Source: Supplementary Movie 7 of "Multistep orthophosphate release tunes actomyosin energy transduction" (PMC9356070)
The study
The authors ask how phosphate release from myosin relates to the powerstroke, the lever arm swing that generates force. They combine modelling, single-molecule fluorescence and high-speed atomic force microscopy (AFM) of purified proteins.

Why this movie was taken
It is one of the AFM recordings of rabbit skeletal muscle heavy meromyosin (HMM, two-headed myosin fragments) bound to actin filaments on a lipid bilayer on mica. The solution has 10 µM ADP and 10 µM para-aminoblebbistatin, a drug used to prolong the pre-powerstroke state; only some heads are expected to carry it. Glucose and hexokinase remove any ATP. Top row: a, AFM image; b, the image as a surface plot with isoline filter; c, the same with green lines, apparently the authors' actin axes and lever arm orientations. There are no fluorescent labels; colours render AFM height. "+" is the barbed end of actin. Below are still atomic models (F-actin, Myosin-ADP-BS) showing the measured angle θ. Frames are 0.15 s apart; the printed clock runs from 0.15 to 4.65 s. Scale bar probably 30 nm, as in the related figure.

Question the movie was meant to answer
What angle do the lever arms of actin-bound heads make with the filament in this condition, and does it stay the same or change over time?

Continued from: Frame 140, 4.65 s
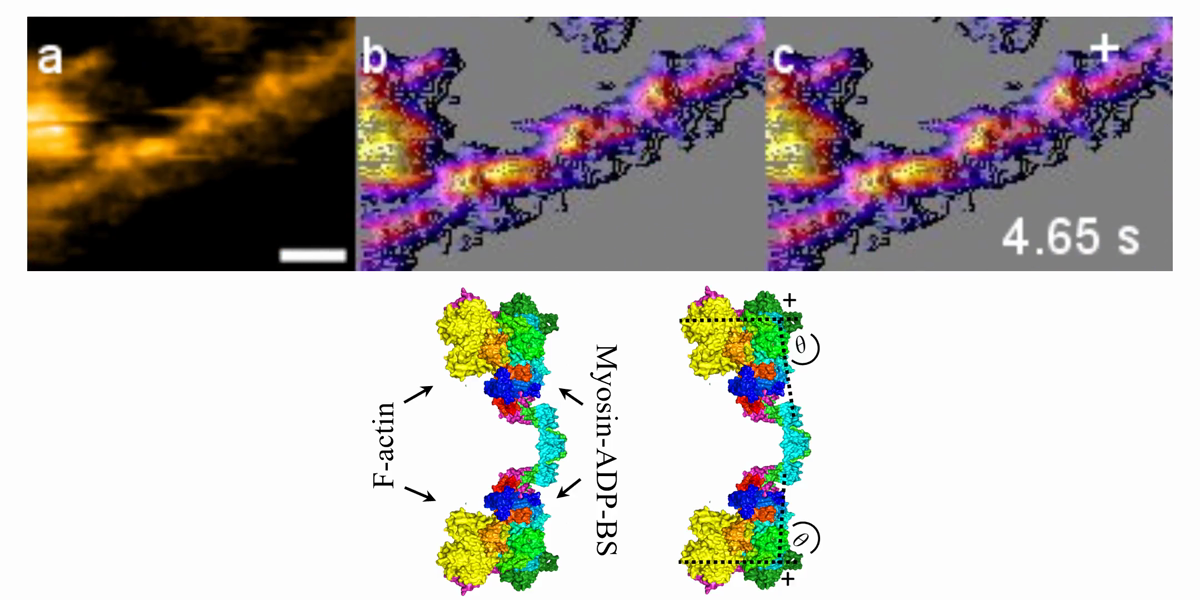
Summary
Muscle myosin normally makes force when its actin-bound head swings its lever arm toward actin's barbed end. Here ATP is removed and ADP and para-aminoblebbistatin are present, so normal cycling should stop and heads should stay bound, some perhaps held before the stroke.

At 0.15 s two actin filaments carry HMM knobs, with levers traced roughly across them. The network shifts and rearranges around 1.05-1.20 s, probably through drift or tip drag, then regains two filaments by 1.35 s. A cross-link appears at 1.65 s, fades and refills by 2.10 s, and largely opens by 2.25 s. One lower-filament site can be followed from 1.35 s to the end. If it is a single head, it stays on its actin while its lever alternates: leaning at 2.10-2.40 s, upright at 2.55 s, leaning at 2.70 s, upright at 2.85 s, leaning at 3.00-3.15 s, and variable later. Tall clumps come and go around it. By 4.50-4.65 s the upper actin loses its continuous course, yet the lower-filament knobs stay.

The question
The movie answers partly. Most levers are traced 50-90° from the barbed direction, with extremes near 35° and 105°, both at 3.60 s. The angle does not stay fixed at the best-followed site: about 68° at 1.35 s, 48° at 1.50 s, 80° at 1.65-1.80 s, 50-55° at 2.10-2.40 s, 88° at 2.55 s, 52° at 2.70 s, 84° at 2.85 s, 53-57° at 3.00-3.15 s, 72° at 3.45 s, 34° at 3.60 s, 57° at 3.75-3.90 s and 74° at 4.20 s. These changes go both ways and do not show a lasting, one-way powerstroke. In the study's ADP-only recording (Supplementary Movie 2), nearly all clearly traced levers lean at about 45-70°, whereas another recording with the drug (Supplementary Movie 6) spans about 45-95°. The upright postures are therefore probably linked to the drug, although individual drug-bound heads cannot be recognised. Blurred heads, hand-placed lines, uncertain identity and many untraced frames, including 1.20 and 4.65 s, limit precision; a 2 nm error at each end of a lever alone gives roughly 10°.

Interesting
First, a bound head's lever is traced switching by 25-40° in successive images without ATP (2.40-3.00 s). This could mean drug release and rebinding, or a compliant lever under changing strain. Earlier work proposed that blebbistatin with ADP holds myosin at the start of the stroke, but a crystal structure placed that complex nearer the stroke's end (PMC7582316), so one head might visit both. I am moderately sure the traces switch, less sure of the size and cause, because the head's blurred outline in the height images does not follow the traced angles consistently. Faster imaging of isolated heads, with and without drug and at varied tip force, with blinded tracing, would test it.

Second, HMM seems to form a stable and a mobile population: some knobs persist while clumps vanish within a frame or two (2.55-2.70, 3.00-3.15 s). The mobile protein could be weakly bound, drug-carrying or unattached HMM. Confidence is moderate, since the tip may drag protein. Varying drug, salt and tip force would help.

Third, a lobe repeatedly appears on the actin side opposite the marked head (2.40-2.85, 3.45 and 3.90 s). It may be a partner head binding intermittently, or flattened HMM. Confidence is low. Comparing single-headed S1 with HMM would test this.

